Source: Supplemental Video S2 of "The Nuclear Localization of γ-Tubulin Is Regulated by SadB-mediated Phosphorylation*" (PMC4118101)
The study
The authors work with cultured human U2OS and mouse NIH3T3 cells and ask what controls where γ-tubulin, a protein involved in microtubule assembly, is located in the cell, and how this relates to the cell cycle. They express GFP-tagged γ-tubulin versions altered at one serine, Ser385.

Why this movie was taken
It is part of the live imaging of mitotic U2OS cells expressing a GFP-tagged C-terminal γ-tubulin fragment (residues 334–452). Here the fragment is probably the D385 version, in which aspartate mimics phosphorylated Ser385. The file order is not certain: it could instead be Video S4, with the unmutated S385 fragment. Green is the GFP-tagged fragment, in a single confocal panel; DNA and microtubules are not labelled. A matching transmitted-light (DIC) video of the same cell is a separate file. The methods give one image every 2 min; there are 82 frames, with no printed clock or scale bar.

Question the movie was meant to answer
Where is the GFP-tagged fragment in a mitotic cell over time, and what does the cell do?

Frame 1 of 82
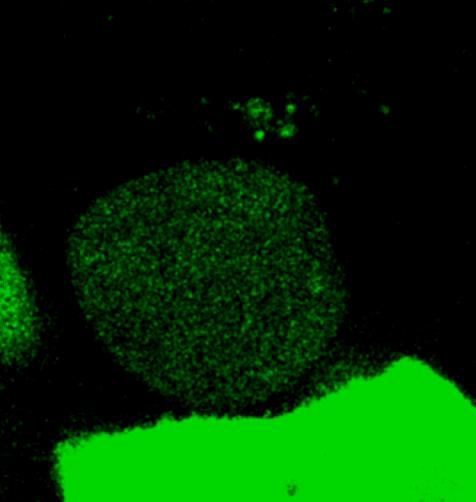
The system is a human U2OS cell carrying a GFP-tagged C-terminal piece of γ-tubulin. Full-length γ-tubulin works mainly in ring complexes at centrosomes, where it seeds microtubules, and these complexes increase at the spindle poles as a cell enters mitosis. A smaller pool enters the nucleus, and the C-terminal region retained here is known from other work to carry nuclear-localization and DNA-binding sequences. Ser385 lies within it, so an aspartate there tests whether mimicking phosphorylation changes where the fragment goes. Mitosis is informative because the nuclear envelope breaks down, mixing nuclear and cytoplasmic proteins, and then re-forms, forcing them to sort again.

At the start, the fragment is spread through one large, rounded compartment as fine, dim grain, without convincing spindle poles or a clear chromosome-shaped zone of enrichment or exclusion. The even spread and absence of a nuclear outline fit a rounded mitotic cell with an open nucleus, but without the DIC or DNA channel I cannot fix the stage, or fully exclude a large interphase nucleus with fragment inside. The bright puncta just outside may be aggregates, vesicles or debris. The adjacent cell expresses so much more fragment that its signal saturates, hiding any internal localization.

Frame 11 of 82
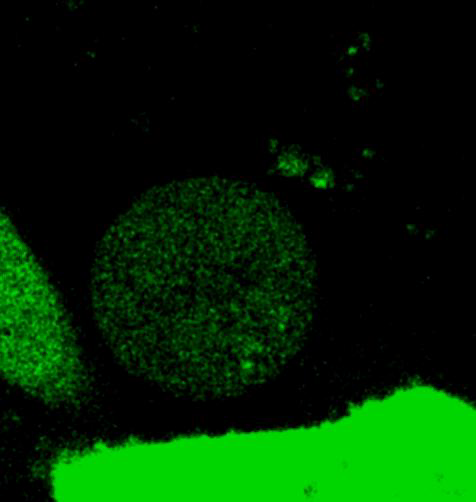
The cell finishes rounding up and gathers its chromosomes toward the spindle equator. Over about 20 minutes its broad, uneven outline tightens into a nearly perfect circle, losing roughly 15% of its diameter, mostly in the first 10 to 14 minutes, and a gap opens between it and the saturated neighbour. In other mitotic cells, weakened adhesions, actomyosin tension in the cortex and raised internal pressure drive this, giving the spindle room; a smaller cross-section then probably means a taller cell. This makes the earlier alternative of an interphase nucleus less likely.

The fragment stays dispersed to the cell edge, with no nuclear boundary. The central dip is weak in any one frame, but over the last 8 minutes it forms a bar across the cell where the matched transmitted-light view shows chromosomes collecting, so the chromosomes probably exclude the fragment. A few brighter puncta recur on one side. They lie among refractile granules seen in transmitted light, so vesicles or aggregates fit better than spindle poles. The left-hand neighbour extends closer.

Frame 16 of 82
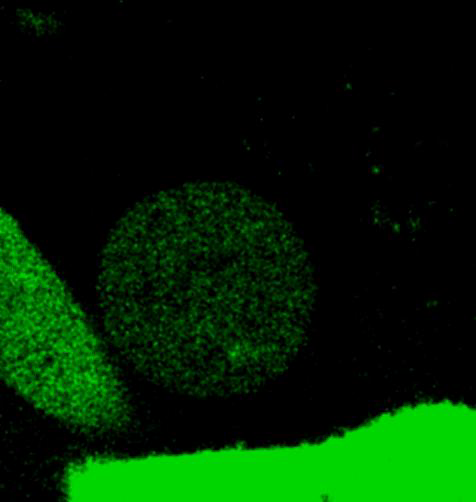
The cell holds its rounded mitotic shape with its chromosomes at the equator, as in late prometaphase or metaphase. Its outline stays almost circular and tightens only a few percent over these 10 minutes, so most of the rounding is over. In other cells this is when the spindle aligns chromosomes while the checkpoint delays anaphase, and here there is no elongation or furrow.

The fragment stays dispersed to the cell edge. Its central dip changes from frame to frame because the signal is grainy, but across the interval it keeps the place of the chromosome plate seen in the matched transmitted-light view, so chromosome exclusion is now the better reading. A small, variable focus persists on the same side without an opposite partner. It coincides with a refractile granule, so a fragment-bearing or autofluorescent vesicle fits better than a spindle pole.

Meanwhile the left-hand neighbour advances steadily by roughly a quarter of the mitotic cell's diameter, probably migrating or spreading into space freed by rounding. The external puncta beside the mitotic cell disperse or leave the focal plane, so they were not fixed to it.

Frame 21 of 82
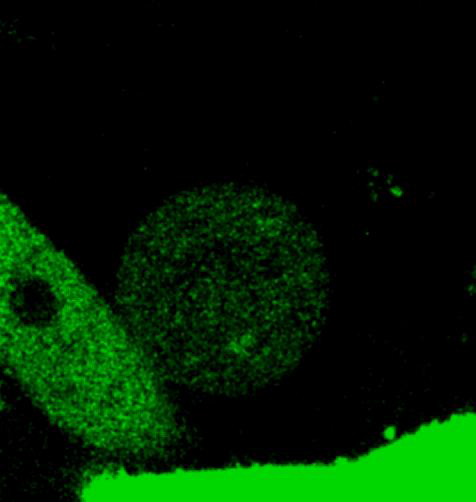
The mitotic cell stays in metaphase: its chromosomes remain across the equator in the matched transmitted-light view, its diameter barely changes, and it neither elongates nor furrows. The fragment is reduced over that plate and otherwise fills the cell, so it has not detectably loaded onto the chromosomes.

The recurring focus is clearer in the last frames, and a fainter patch appears on the opposite side of the plate, a little over half the cell's diameter away. That spacing would suit spindle poles, but the stronger focus coincides with a refractile granule about as wide as it is, so it is more likely a vesicle or inclusion. The second patch has no distinct granule beneath it and varies from frame to frame; uneven cytoplasm or a weak pole both remain possible.

The left-hand neighbour continues forward, beyond a small drift of the field, and closes the gap to the mitotic cell. A round, fragment-poor area enters view with it. That could be a nucleolus, which would make the bright compartment largely nucleus, or a vacuole in the cytoplasm; this channel cannot decide.

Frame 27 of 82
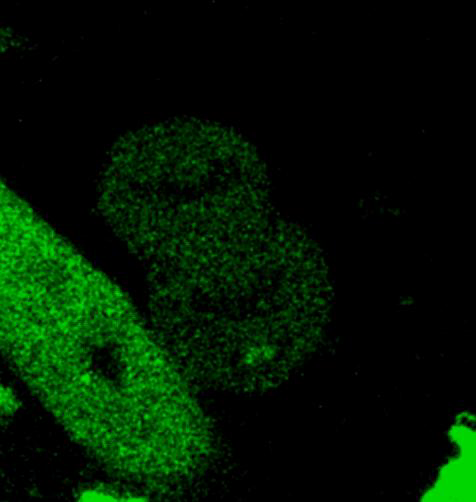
The cell enters anaphase and begins cytokinesis. It stays round for about 8 minutes with its chromosomes at the equator, lengthens slightly as they part into two sets, and within the next 2 minutes extends strongly at one end and narrows across the middle into two lobes. In other cells, this speed reflects anaphase spindle elongation followed by RhoA-driven actomyosin contraction at the equator.

Each lobe now has a fragment-poor band lying across the division axis, with signal between the bands. The bands fall on the two chromosome sets seen in the matched transmitted-light view and hold well under half the signal between them, so the separated chromosomes exclude most of the fragment. The recurring focus, often two close spots, lies on the axis on the polar side of one band, but it still travels with a ring-like refractile granule. A vesicle or inclusion is therefore likelier than pericentrosomal material, and no partner marks the other lobe. The fainter patch seen during metaphase lay off this axis, so it was probably not the opposite pole unless the spindle turned.

The saturated neighbour retracts, while the fragment-poor area in the left-hand cell shrinks and moves toward its advancing end, favouring a vacuole somewhat over a nucleolus.

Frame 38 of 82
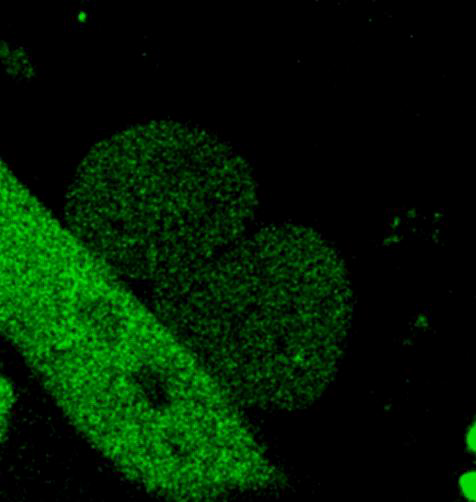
The cell completes furrow ingression and becomes two daughters, whose nuclei begin to re-form: within 2 minutes a clear gap separates them in this plane, leaving facing corners drawn out. A thin midbody bridge could remain out of focus, so this does not show abscission. The lower daughter's cleavage-side edge is ragged for several minutes because its cortex blebs there, as the matched transmitted-light view confirms, then smooths. Both daughters round up, press back together and gain some cross-section.

The fragment-poor bands fade within about 6 minutes of separation, leaving the fragment nearly even in both daughters. Decondensing chromatin probably admits it. By the end, transmitted light begins to show a curved nuclear outline in the lower daughter, yet the fragment is neither concentrated in that region nor excluded from it. The focus near the old pole largely disperses, apart from a small spot in the lower daughter; as it lay on a refractile granule, movement of that granule out of focus explains this better than shedding of pericentrosomal material.

In the advancing left-hand cell, the fragment-poor area regrows, then fades, keeping a nearly constant distance from a fainter second one. The darker one lies in granule-rich cytoplasm, which favours a vacuole; the fainter one overlies a smooth round body and could be a nucleolus.

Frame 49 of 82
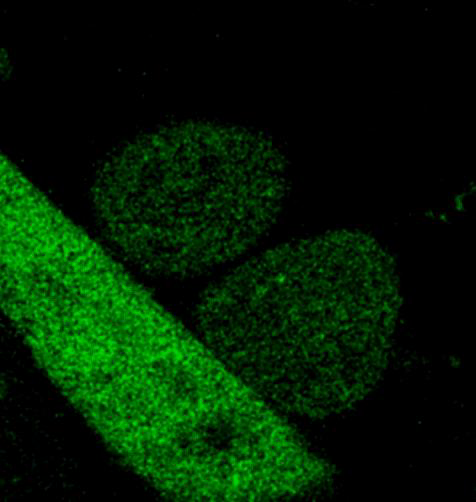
The daughters begin to flatten while staying in contact. The fragment signal seems to part them: they look pressed together for about 10 minutes, then a gap opens and becomes continuous over the last 8. In the matched transmitted-light view, however, they keep a shared border throughout, so the gap probably appears because their sides slope away from each other at the height of the confocal slice. The lower daughter also shifts in the direction the left-hand cell's edge is moving. Neither daughter's slice gains much area, but hazy, thin margins seem to extend beyond it, so re-spreading is probably under way below this plane.

Nuclei with smooth outlines are visible in transmitted light, yet the fragment remains nearly even to each boundary, with no nuclear outline of its own. Active accumulation should leave a smaller, brighter compartment, which has not appeared. Small spots in the lower daughter now lie nearer the cleavage side; one sits on a refractile granule, so a vesicle is likelier than a centrosome.

The left-hand cell carries both fragment-poor areas forward as a pair, the darker one still in granule-rich cytoplasm. A bright focus appears ahead of them, holds its place near the cell's tip and then fades, probably an inclusion crossing the focal plane.

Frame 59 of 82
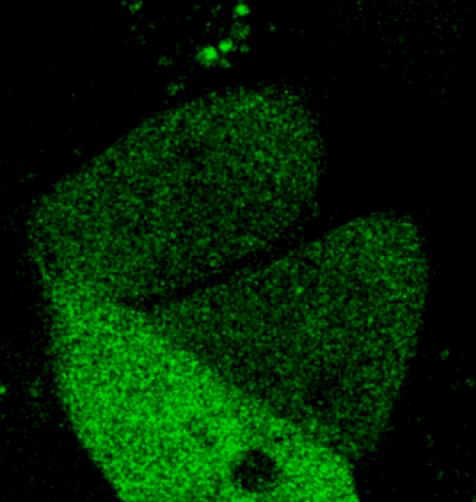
The daughters re-spread, as cells do when they rebuild adhesions after mitosis. The upper one first loses a little cross-section, then lengthens away from the left-hand cell; the lower one becomes a wedge with a drawn-out corner. The matched transmitted-light view shows both as flat cells with thin margins and a shared border by about 108 minutes. In the last 2 minutes the upper daughter appears to enlarge abruptly, the gap between the sisters narrows to a slit and puncta appear in the cell beyond. The transmitted-light outlines hardly change in that step, but their detail sharpens, so this is mainly a focal shift toward the broader cell bases.

The left-hand cell's trailing portion vanishes in the same step, and the upper daughter occupies part of that space. The shared timing argues against a sudden tail release; its rear more likely lies above the new focal plane, overhanging its neighbours, while the cell as a whole keeps migrating.

The fragment stays nearly even, without nuclear accumulation, about an hour after division. Small spots recur near the lower daughter's cleavage-facing side, in a region rich in refractile granules, so vesicles are likelier than a centrosome.

The left-hand cell's larger fragment-poor area becomes almost as dark as background, and irregular before rounding; with its granule-rich surroundings, this favours a vacuole over a nucleolus. The fainter one stays ambiguous.

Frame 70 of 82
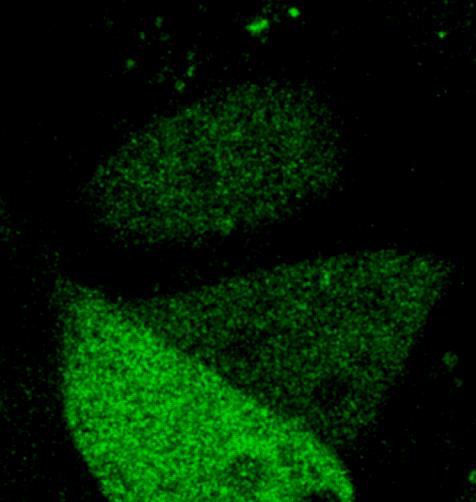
Both daughters keep spreading, although the fragment signal makes them seem to diverge. The lower one draws out corners into a broad triangle. The upper one's slice shrinks by roughly a third into a soft-edged oval and the slit between the sisters reopens, but in the matched transmitted-light view the upper cell stays broad, its thin free margin advances and it keeps its border with its sister. The apparent pull-back is therefore the focal plane rising through a low, sloping cell, which leaves only its thicker central region in the slice.

The fragment remains dispersed in both daughters with no nuclear accumulation about 80 minutes after division. Transmitted light shows a nucleus with large nucleoli in the upper daughter, and most of the slice that remains bright overlies this nuclear region, so the fragment is probably present in the nucleus rather than kept out. The spot near the lower daughter's sister-facing edge coincides with a refractile granule, so a vesicle is likelier than a centrosome; the intermittent spot in the upper daughter is unresolved.

The left-hand cell moves forward, stretching its rear into a thin tail that then shortens and fades. Its last adhesions may be releasing, but the same rise in focus could hide a thin tail.

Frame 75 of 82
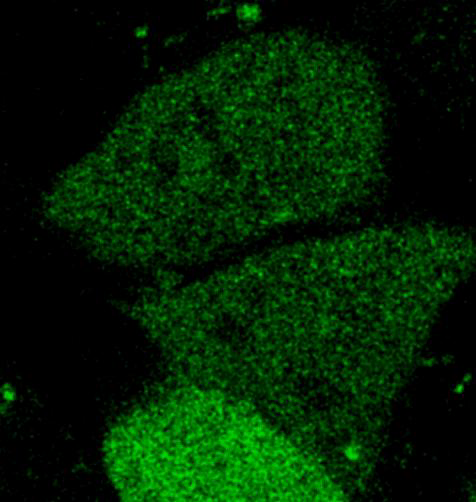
Both daughters are flat, spread cells, and their nuclei contain the fragment. The upper daughter's slice shrinks and dims further for 4 minutes, then within a single 2-minute step reappears about twice as large, with a drawn-out end, while the lower daughter broadens and the left-hand cell's visible edge jumps back. The matched transmitted-light view shows no such jump in the daughters' outlines, so this is a refocus nearer the substrate. Afterwards shapes change little, although the upper cell's tip pulls in slightly and the left-hand cell keeps moving away.

The lower daughter now occupies space the left-hand cell seemed to cover, as expected if that cell overhung it. Faint material in the slit between the sisters could be thin protrusions or a bridge remnant.

The new plane cuts the upper daughter's nucleus. Its small fragment-poor areas match the elongated nucleoli seen in transmitted light, with roughly half to two-thirds of the signal around them, while the surrounding nucleoplasm is as bright as the cytoplasm. About 90 minutes after division the fragment has therefore entered the nucleus, or was retained there, without accumulating. The bright spot at the lower daughter's far corner lies on a large refractile granule, so it is probably a vesicle or inclusion; the upper daughter's sister-facing focus remains unidentified.

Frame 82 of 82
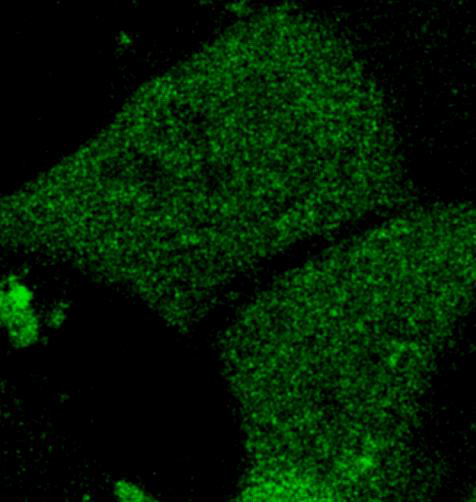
The daughters are spread interphase cells, with the fragment shared between nucleus and cytoplasm. The upper one first extends its tip away from its sister steadily, then within about 4 minutes seems to broaden and draw out a corner toward the lower daughter, which widens too. The matched transmitted-light view already shows the sisters in contact there and little change in outline, so the late gain is probably mostly another focal shift toward the substrate. The faint material at the end of the slit joins that corner, so it was more likely the upper cell's thin margin than a bridge remnant. The bright left-hand cell moves almost out of view, uncovering more of the lower daughter, which supports overlap.

About 105 minutes after division, the fragment in the upper daughter's nucleoplasm equals that in its cytoplasm, and only the nucleoli, visible in transmitted light, are darker. Together with the gap left by each nucleolus, this argues for real nuclear entry rather than cytoplasm seen above or below the nucleus. The cell is very probably the phosphomimic D385, and in the matched S385 recording the daughters' nuclei become clearly brighter than the cytoplasm beside them over a similar time. Phosphomimicry therefore appears to limit nuclear accumulation, not entry, although these are single cells. The upper daughter's sister-facing focus does not persist, so it is not evidence for a centrosome.

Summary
One U2OS cell rounds up, divides and yields two spreading daughters while its γ-tubulin fragment stays mostly dispersed. At 2 min per frame, the outline tightens into a circle over 0–20 min, probably through cortical tension and weakened adhesion, while the chromosomes gather at the equator; they part between about 48 and 50 min. The cell furrows at about 52 min and is two bodies in this plane by 54 min. The metaphase plate and the anaphase chromosomes exclude much of the fragment, and these gaps fade by about 60 min. A focus on the polar side of one chromosome set follows a refractile granule, so it is probably a vesicle rather than a spindle pole. The daughters then flatten and spread while keeping a shared border; the gap between them, the upper one's apparent retraction and its sudden enlargements come mainly from the height of the focal plane. By 144–160 min the fragment fills the upper daughter's nucleoplasm and cytoplasm equally, leaving nucleoli dark. Meanwhile a brighter, unsaturated left-hand neighbour migrates past, probably overlapping the lower daughter. Abscission is not resolved.

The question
The movie largely answers this when read with the matched transmitted-light view. The fragment is dispersed through the rounded cell but reduced at the chromosomes (from about frame 8, clearest at frame 27), then nearly even in both daughters (frames 38–82). The cell divides and its daughters spread. In the upper daughter, nucleoplasmic and cytoplasmic signals are equal (ratio 1.0) up to about 105 min after division, so the fragment is in the nucleus but does not accumulate there. Centrosomes are not identified. The captions and the other recordings make D385 very probable here. The matched S385 cell concentrates its fragment in the daughters' nuclei over a similar time, which suggests that mimicking phosphorylation at Ser385 opposes nuclear accumulation; one cell of each kind cannot establish it.

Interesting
1. The mitotic chromosomes exclude the fragment, although its C-terminal region is reported to bind DNA (PMC11862694). The S385 cell's metaphase plate excludes its fragment too, so the exclusion is not specific to D385. Compact chromatin may block binding, or binding may be too weak to see. I am fairly confident of the exclusion; H2B-mCherry co-imaging, with free GFP as a control for volume exclusion, would test the cause.

2. The caption calls D385 cytosolic, yet here it fills the nucleoplasm as much as the cytoplasm. Ser385 may control retention or active import while a small protein still passes nuclear pores, or the fragment may be trapped as the nucleus re-forms. The S385 cell also labels bright thread-like cytoplasmic structures that D385 does not. I am fairly confident of the equal levels and less so of the cause; FRAP of the nucleus and a free-GFP control would test it.

3. The left-hand neighbour advances alongside the dividing cell, and the lower daughter shifts the same way as its edge. It may exploit space freed by rounding and push or drag the daughter. The migration is clear, but the mechanical link is a guess. Tracking many sparse and crowded divisions with traction-force imaging, or blocking neighbour migration, would test it.

